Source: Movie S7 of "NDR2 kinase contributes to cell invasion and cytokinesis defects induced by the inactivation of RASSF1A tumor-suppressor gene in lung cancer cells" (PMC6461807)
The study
The authors use siRNA to lower RASSF1A, a tumour suppressor often inactivated in lung cancer, in cultured human bronchial epithelial cells (HBEC). They test how RASSF1A, the kinases NDR1 and NDR2, the Rho activator GEF-H1, RhoB and YAP affect cell movement, invasion and cell division.

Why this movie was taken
It is one of several live recordings used to follow individual cells from rounding up onwards. The cells are HBEC-3 transfected with siRNA against RASSF1A; cells given a non-silencing siRNA (siNeg) are shown in a separate file. It is a single grey-scale view with a relief-like look, apparently transmitted light (the contrast method is not stated), with no fluorescent marker. Cells were kept at 37 °C in 5% CO2. The methods give one image every 2 min with a 20x or 60x objective; which objective was used here is not stated. No clock or scale bar is visible in the frames supplied.

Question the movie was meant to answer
How does an HBEC-3 cell with reduced RASSF1A behave after it rounds up, and does it go through the steps of cell division?

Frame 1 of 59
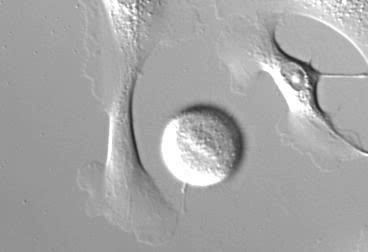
The central bronchial epithelial cell has rounded up, most likely for mitosis. It has drawn its body into a smooth sphere while its neighbours stay flat and spread, with thin ruffled lamellipodia; one neighbour still shows an interphase nucleus with a prominent nucleolus. In dividing cells generally, focal adhesions are dismantled and RhoA, activated largely by Ect2, drives actomyosin to stiffen the cortex, while osmotic swelling pushes outward. This makes room for the spindle. A thin strand still ties the sphere to the substrate, probably a retraction fibre left as the margin withdrew.

Inside, no nuclear outline or nucleolus can be made out, and a faint oblique band crosses the granular cytoplasm. This could be chromosomes aligned at a metaphase plate, but without a DNA marker that is a guess. The smooth, unblebbed surface argues against apoptosis, though simple detachment remains possible.

Normally, anaphase would follow, then a RhoA-driven equatorial ring would furrow the cell, and the daughters would respread and separate by abscission. RASSF1A binds microtubules and, in other work, influences mitotic progression and cytokinesis; GEF-H1, a microtubule-regulated Rho activator, could link its loss to cortical contractility. The test is whether this depleted cell completes those steps.

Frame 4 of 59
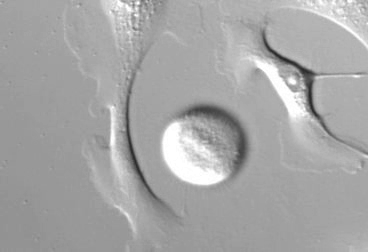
The rounded cell is holding in its mitotic-like state rather than advancing. It stays spherical, without elongation, furrow or blebs, so the cortex is probably still under even actomyosin tension balanced by internal pressure. The oblique band keeps its orientation through the interval and stands out better from the granular cytoplasm. That strengthens the metaphase-plate reading, with a spindle lying across the band, though unlabelled chromosomes remain an inference. In dividing cells generally, the spindle checkpoint blocks anaphase until every kinetochore is attached; a pause of about 6 min, if every acquired image is shown, is too short to suggest arrest.

The strand at its base has thinned but still reaches the substrate, and faint fine fibres fringe the margin, fitting retraction fibres that anchor a mitotic cell; a slight focus change could contribute to the thinning.

The neighbours remain in interphase and motile. The elongated cell beside it broadens its upper lamella while its lower lobe draws in along a taut concave edge, and the nucleated neighbour pushes its lower lamellipodium forward, probably by Rac- and Arp2/3-driven actin assembly.

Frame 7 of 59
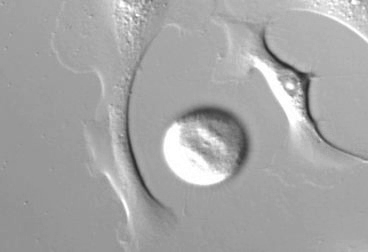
The rounded cell enters anaphase. The single oblique plate, still intact when the interval began, breaks up within one image, and over the next two it resolves into two parallel stripes that move apart across the old band. By about 12 min their spacing is close to 0.3 of the cell's diameter. Each stripe carries its own bright and dark edge in the same order, so they are two bodies rather than the paired edges of one plate. Without a DNA marker, sister chromatids remain an inference, but a strong one.

APC/C, released from the spindle checkpoint, would have destroyed securin and cyclin B, freeing separase to cut cohesin. Kinetochore microtubules then pull the sets poleward. The cortex stays spherical, with no elongation or furrow, as expected this early. RASSF1A depletion has not visibly prevented spindle assembly, alignment or anaphase onset in this cell.

The nucleated neighbour has lost its long side process: the strand shortened to a stub within a few minutes, probably by adhesion release and recoil, as its lower lamellipodium advanced. The elongated cell keeps extending its upper lamella while its lower lobe narrows.

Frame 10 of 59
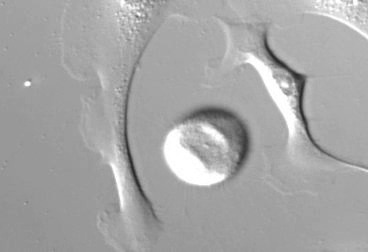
The rounded cell carries anaphase forward, moving both chromatid sets toward opposite sides of the cortex. Over about 6 min, if no acquired images were skipped, their spacing grows from about 0.3 to 0.4 of the original cell diameter. The set nearer the nucleated neighbour and the one nearer the elongated neighbour shift by similar amounts, which fits a symmetric bipolar spindle rather than a tilting plate or focus change. Between them a widening granular zone probably holds the spindle midzone. Kinetochore microtubules would be shortening while antiparallel midzone microtubules slide the poles apart.

The cortex has barely responded: the cell is only slightly longer along the spindle axis and slightly narrower across it, without a furrow. The RhoA zone that midzone signals normally place at the equator has produced no visible ingression yet. RASSF1A depletion has not visibly blocked chromatid separation.

The elongated neighbour is redistributing protrusion: its upper lamella now draws back while ruffles spread along its flank and lower end, and the opposite lower corner retracts. The nucleated neighbour loses its side lamella but keeps its lower lamellipodium facing the dividing cell, consistent with protrusion and adhesion turnover being locally controlled.

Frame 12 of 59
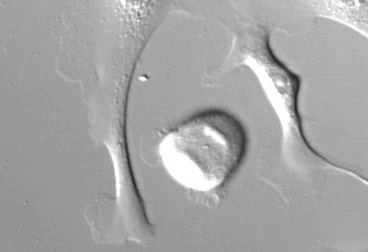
The rounded cell is leaving its mitotic sphere and may be attempting cytokinesis. Its two chromatid sets are still parting, now by almost half the original cell diameter, with granular cytoplasm between them. Its flanks flatten and become slightly indented near the two ends of the midzone, where an equator would lie, while its two caps stay curved. Midzone-recruited Ect2 would normally activate RhoA there and assemble a contractile actomyosin ring, so this may be a first weak contraction. The response is slight: the cell has lengthened by only about 5% along the spindle axis and narrowed by about 7% across it. In the companion siNeg recording, the cell lengthens by about 30% before it furrows.

Small bleb-like or ruffled protrusions now appear beside both flanks, just outside the equator on the half facing the elongated neighbour, and a faint thin lamella emerges at that cap. Falling Cdk1 activity probably permits early re-adhesion, helped by pressure on weaker cortex. Their restricted sites argue against apoptotic blebbing. Completion of cytokinesis is untested.

The elongated neighbour spreads its lower side lamella as its trailing corner retracts further.

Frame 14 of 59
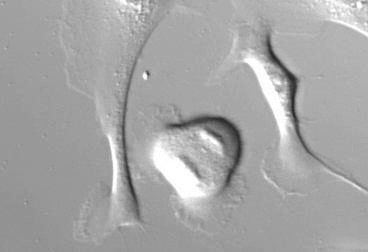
The dividing cell is now respreading faster than it is visibly furrowing. The small protrusions beside its flanks have grown within about 4 min into broad, thin, ruffled lamellae, around the half facing the elongated neighbour and along the lower flank. This looks like actin-driven spreading more than pressure-driven blebbing, probably through Rac and Arp2/3 as Cdk1 activity falls and adhesions reform. The cap facing the nucleated neighbour stays smooth and rounded, so spreading is asymmetric.

Inside, both chromatid sets stand out as short parallel bars with granular cytoplasm between them. Their spacing has almost stopped growing at about half the original cell diameter, so anaphase movement is nearly complete and the cell is probably nearing telophase.

The flanks are flatter and slightly concave, but ingression has barely deepened. In many cells spreading accompanies a deep furrow; here weak equatorial contraction, or simply early timing, could explain the mismatch. Cytokinesis failure cannot yet be inferred.

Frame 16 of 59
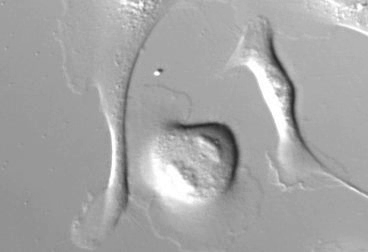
The dividing cell is flattening as one body instead of pinching in two, so mitotic exit is outrunning any visible cytokinesis. Over about 4 min its lamellae extend and thin into broad, smoother sheets, and the edge of the body facing the elongated neighbour softens into a low slope. Falling cortical tension and renewed adhesion probably drive this.

The two chromatid sets remain parallel with little further separation, so anaphase movement is nearly finished. The set facing the elongated neighbour has become more irregular, perhaps as chromatin decondenses, though thinning of the cell also alters contrast. Granular cytoplasm stays broadly continuous between them.

A notch briefly indents the cap facing the elongated neighbour, then fills; it lies at a pole, not the equator, so spreading or cortical relaxation explains it better than furrowing. The equatorial indentations have not deepened, so any furrow that began there has stalled. Weak or mislocalised contractility is possible, but late ingression is not excluded.

The elongated neighbour withdraws its lower corner, leaving fine retraction fibres.

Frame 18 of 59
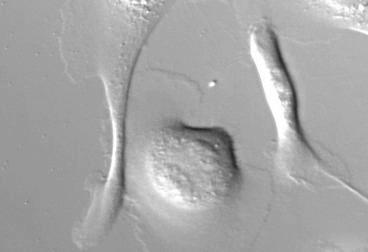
The dividing cell is still respreading without pinching, and over about 4 min even its last rounded part gives way. Its lamella advances on nearly every visible side: toward the nucleated neighbour, toward the lower end of the elongated neighbour, and into the gap between their upper parts. The body behind it becomes lower and less steep. The smooth cap facing the nucleated neighbour loses its curve and becomes angular, so the spreading asymmetry noted earlier is fading. Adhesion and Arp2/3-driven actin growth are probably now overcoming cortical tension around most of the margin.

No equatorial cleft has appeared, and granular cytoplasm still joins the two halves. Failed or regressed cytokinesis becomes more plausible, although a late furrow is still possible. The putative chromatid sets have lost their sharp edges without moving clearly farther apart, which fits decondensation at telophase, but flattening also weakens relief contrast and no nuclear outline is visible.

The nucleated neighbour withdraws its upper side lamella and part of its lower ruffled edge, close to the arriving lamella; contact inhibition is possible, but contact is not clear.

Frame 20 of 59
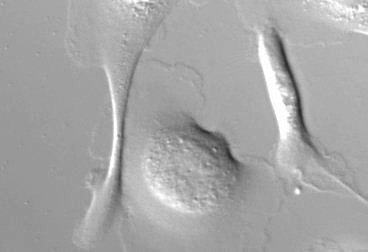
The cell that rounded up is still respreading as a single body, so mitotic exit proceeds without the equatorial constriction that would separate two daughters. Over about 4 min its last steep face, the cap toward the nucleated neighbour, sinks from a square shoulder into a low, kinked slope, probably as cortical tension falls and new adhesions pull cytoplasm outward. The kinks are shallow and sit at a pole, so they are unlikely to be a furrow.

Both chromatid sets fade toward the texture of the granular cytoplasm, but each still leaves a faint stripe, parallel to its partner and still well apart. Decondensing chromatin at telophase would fit, though flattening also lowers contrast; no reforming nuclear outline is visible. Failed cytokinesis gains support, though a late furrow remains possible.

The lamella now meets or nearly meets the nucleated neighbour's lower lamella. That neighbour shifts its upper end away and renews ruffles on its lower margins, so its recent withdrawal was not sustained. The elongated neighbour extends a thin lamella along its outer flank as its upper one retreats slightly.

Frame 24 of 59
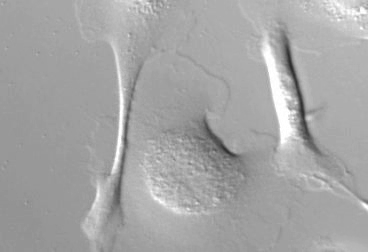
The cell that rounded up is completing its return to a flat, adherent shape, still as one undivided body. Over about 8 min its last steep face loses its kinks step by step and tightens into a smooth concave arc between two advancing lamellae. A contractile actin bundle probably spans this non-protruding edge, held under tension by adhesions at both ends. The arc lies at a former pole, parallel to the old band, so it is not a furrow.

The upper lamella advances steadily into the gap between the neighbours, and its ragged front becomes smoother, fitting sustained Arp2/3-driven growth.

The two chromatin stripes have almost faded into uniform granules, and no nuclear outline is visible. About 38 min have passed since anaphase onset, if no images were skipped. Furrows in most cultured cells ingress well before this, so cytokinesis failure is now the favoured reading. Two nuclei, or one large one, reforming here would test it.

The elongated neighbour keeps withdrawing its upper lamella.

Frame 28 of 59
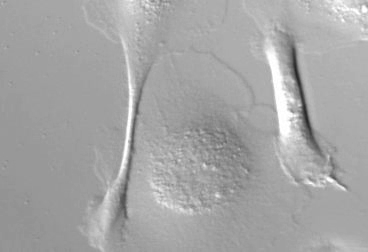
The cell that rounded up has regained a spread margin on all visible sides, still as one undivided body. Over about 8 min its last concave edge softens, shallows and disappears, while the lamellae on either side join into a continuous thin sheet around a low granular mound. If a contractile bundle spanned that arc, its tension was short-lived. It probably yielded as Arp2/3-driven growth and new adhesions filled the gap and cortical contractility fell.

Organelles stay gathered in one central mass rather than two daughter centres, and no cleft or midbody crosses it. Smoother patches appear among the granules, but none has a nuclear outline, so nuclear number remains unknown. About 46 min after anaphase onset, this strengthens the case for cytokinesis failure.

The upper lamella meets or nearly meets a small rounded lamella from the nucleated neighbour. That neighbour abruptly shortens its long lower process to a spike within about 2 min, probably by adhesion release and recoil. The elongated neighbour's narrow stalk shifts toward the respread cell.

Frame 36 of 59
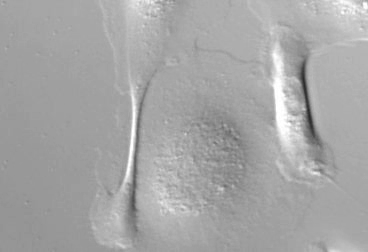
The undivided cell is still flattening and filling the space between its neighbours. The upper lamella's side margin pushes up to the nucleated neighbour within about 6 min, covering or displacing that cell's small rounded lamella, then largely stalls. Near the elongated neighbour its edge fades and small ruffles appear, suggesting contact or overlap; whether a junction forms cannot be seen.

The granular mound becomes lower and its rim less distinct, probably as cortical tension falls and the organelles settle into a thinner cell, though slight defocus could add to this. It remains one mass without a cleft, midbody or nuclear outline. About 62 min after anaphase onset, a merely late furrow is increasingly unlikely, but nuclear number is still unresolved.

The nucleated neighbour's lower spike thins to a fine, probable retraction fibre as the ruffles behind it shrink. The elongated neighbour broadens its lower lamella into a rounded sheet, and a thin margin appears down its outer flank, so both neighbours remain motile.

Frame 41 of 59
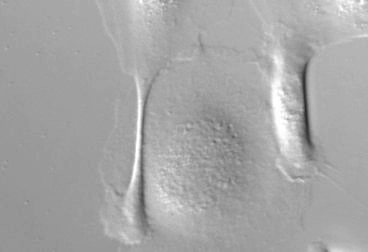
The undivided cell is now consolidating its spread shape. Over about 10 min its granular mass stays a single low oval, with granules shifting locally but no cleft, midbody or sorting into two centres. Organelles are probably redistributing on a rebuilt interphase microtubule array. About 72 min after anaphase onset, cytokinesis failure remains favoured, but no nuclear envelope or nucleolus is visible, so a binucleate state is unproven.

Its upper border with the neighbours changes from a sloping line to a flatter, stepped one with small ruffles, without net advance. The opposing lamellae probably constrain each other, though overlap and a stable junction look alike here.

The elongated neighbour's stalk straightens steadily and its lower lobe swings toward the undivided cell, while the lobe's rounded sheet shrinks to a ragged edge and its upper outer lamella retracts. Tension along the stalk, with outer adhesions releasing, would explain this. Meanwhile the thin margin on the stalk's outer side lengthens upward along it; whether that is this neighbour's lamella or the undivided cell's cannot be told. The nucleated neighbour narrows its lower end, leaving several probable retraction fibres on its outer side.

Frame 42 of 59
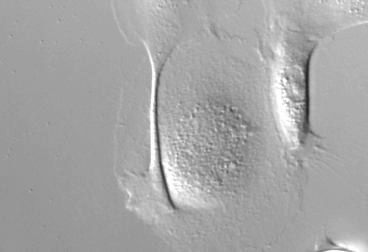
The undivided cell stays a single spread body, and its contents can now be judged better. Its granules are crisper because the view shifts and refocuses here, yet the mass shows no cleft, midbody, second organelle centre or nuclear outline, while the nucleated neighbour's nucleus and nucleolus can be seen in the same image. That supports failed cytokinesis but leaves nuclear number open, since the cells differ in height. Even allowing for the shift, the change is far larger than between other successive images, so recording was probably interrupted and time since anaphase becomes a minimum.

Beyond the shift of the whole field, the elongated neighbour has moved its stalk and lower lobe toward the undivided cell, while the thin margin outside the stalk has moved less. The lobe now ends in a slanting, sharply bounded edge against the cell's steep granular flank, as if pressed against it. Actomyosin tension with outer adhesion release, as suggested before, would explain this, though overlap is possible.

The nucleated neighbour has withdrawn its ruffled lower end, leaving a fan of probable retraction fibres, consistent with contraction outpacing adhesion there.

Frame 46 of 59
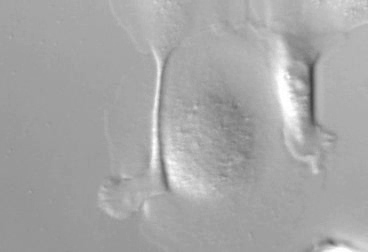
The undivided cell holds its spread shape while both neighbours reorganise their protrusions against it. Over about 8 min its organelles stay in one oval mass with no cleft or second centre. Progressive defocus blurs its granules, however, so the missing nuclear outline says little about nuclear number, even though the taller nucleated neighbour still shows its nucleus. Failed cytokinesis remains the favoured reading.

The elongated neighbour gathers its spread lower lamella into a compact, ruffled lobe pointing away from the undivided cell, and its pointed tip draws upward. A distinct boundary opens beneath the lobe, exposing what is probably the undivided cell's own thin margin, so the two lamellae may have overlapped here. Contact-induced loss of adhesion, with Rac-driven actin growth redirected to the free side, could explain this.

The nucleated neighbour reverses its withdrawal: a rounded lamella with a thickened rim emerges at its lower end midway through the interval and extends to a spike, while a small ruffle forms on its outer side. Protrusion has therefore resumed where contraction had prevailed.

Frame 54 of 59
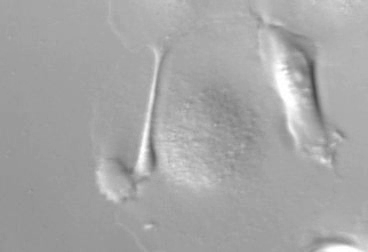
The undivided cell keeps flattening and spreading while its neighbours give ground, still without any sign of a second daughter. Over about 16 min its steep flank beside the elongated neighbour's stalk relaxes into a low slope, and its upper border advances slightly as a smooth arch. The granular mass stays single, with no cleft or nuclear outline, so failed cytokinesis remains favoured and nuclear number open.

The elongated neighbour swings the foot of its stalk away from that flank, reversing its earlier drift. Its lower lobe first becomes sharply bounded at the neck, then rounds into a thick, ruffled knob on a narrowing link as the stalk foot shortens. Local adhesion loss with continued actomyosin contraction would explain this. The thin outer margin creeps outward meanwhile; I assigned it to this neighbour, but it could be the undivided cell's lamella passing beneath the stalk.

The nucleated neighbour compacts into a slanted spindle, its upper end now sharply outlined and its lower rounded lamella largely withdrawn.

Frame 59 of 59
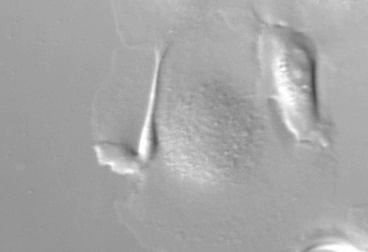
The undivided cell ends the movie spread as a single body, so no completed division is seen after rounding. Its granules stay in one low oval without a cleft, midbody or second centre, at least 108 min after anaphase onset if frames are 2 min apart. Because two chromatid sets parted early, slippage out of mitosis without separation does not fit; failed cytokinesis after anaphase does. Weak equatorial contraction is the probable step. Misregulated GEF-H1 could contribute, but in bronchial cells earlier work reports that RASSF1A loss lowers RhoB through GEF-H1 without affecting RhoA levels (PMC6180646), so a RhoA defect is not a given. Nuclear number is unresolved, and one unlabelled cell cannot establish that RASSF1A loss is the cause.

The elongated neighbour steadily swings its lower knob up and outward into a flatter, ruffled flap, while its stalk foot shortens. The thin margin beyond the stalk becomes a clear arc as that cell contracts, strengthening the idea that the undivided cell's lamella passes beneath it. The nucleated neighbour draws in its lower end, and late in the interval a step and fine strand appear on its facing flank, probably a residual adhesion or lamella edge under tension.

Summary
A mitotic epithelial cell normally stiffens its actomyosin cortex, separates its chromatids, then elongates and contracts an equatorial RhoA-driven ring while its poles relax. Here the RASSF1A-depleted cell starts as a smooth sphere with an oblique, probable metaphase plate (0–6 min). The plate splits at about 8 min, and two parallel chromatid sets move apart to about 0.4 of the cell's diameter by 18 min, then slow near half a diameter by about 26 min; DNA is unlabelled, so their identity is inferred. Its flanks flatten at about 20–22 min, but ingression never deepens. Instead lamellae, probably driven by Rac and Arp2/3, spread around it. It is low and granular by about 38 min and broadly spread by 54 min, and the two sets fade by about 48 min. It stays one body with one organelle mass to the end. Neighbours remain motile: the elongated one thins to a stalk with a ruffled end, and the nucleated one compacts into a short spindle. Times assume 2 min per frame; recording was probably interrupted before frame 42, so later times are minimum values.

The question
The movie answers most of it. The cell rounds (frame 1), aligns a plate (frames 1–4) and enters anaphase (frames 5–10), but only shallow flank flattening suggests cytokinesis onset (frames 11–13). It then respreads without visible ingression, midbody or separation into daughters and remains undivided to frame 59. Because two sets part before it respreads, cytokinesis failure fits and slippage out of mitosis without separation does not. No nucleus becomes visible afterwards, although a taller neighbour's nucleus can be seen, so binucleation is unproven. In the companion siNeg recording, the cell lengthens as its chromatids part, narrows between them and forms two daughters. Other siRASSF1A recordings vary: one cell divides into two, one furrows deeply before its two lobes come back into one spread mass, and one respreads without visible chromatid separation. Failure is therefore neither universal nor fixed at one step, and single cells without a rescue cannot show that RASSF1A loss is the cause.

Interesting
First, chromatid separation and cortical shape change come apart. This cell lengthens by only about 5% along the spindle axis before it spreads, against about 30% in the siNeg cell. In HeLa cells, Ect2 moves to the midzone at anaphase and redirects RhoA to elongate and furrow the cell (PMC3763371). A weak midzone-to-cortex signal, or spreading that starts too early, could explain this. Confidence is moderate for the difference, since it compares one cell with one flatter control, and low for the cause. In bronchial cells RASSF1A loss lowers RhoB through GEF-H1 without affecting RhoA levels (PMC6180646), so imaging Ect2, RhoA and RhoB activity with labelled histone, with and without GEF-H1 restoration, would test it.

Second, a thin margin lies beyond the elongated neighbour's stalk (frames 36–59), and probably belongs to the undivided cell passing beneath it. After frame 43 it moves outward by about a quarter of the original sphere's diameter. This could mean weakened contact inhibition of locomotion. Confidence is low to moderate, because the margin is first seen beside that neighbour's lower lobe. Differently labelled membranes, confocal sections and siNeg comparisons would settle it.

Third, the last rounded polar face becomes a concave arc before being filled by lamella (about frames 20–28). A transient contractile bundle may delay local spreading. Confidence is moderate for the shape change, low for the cause. Live F-actin and myosin II imaging, with laser cutting of the arc, would test tension.

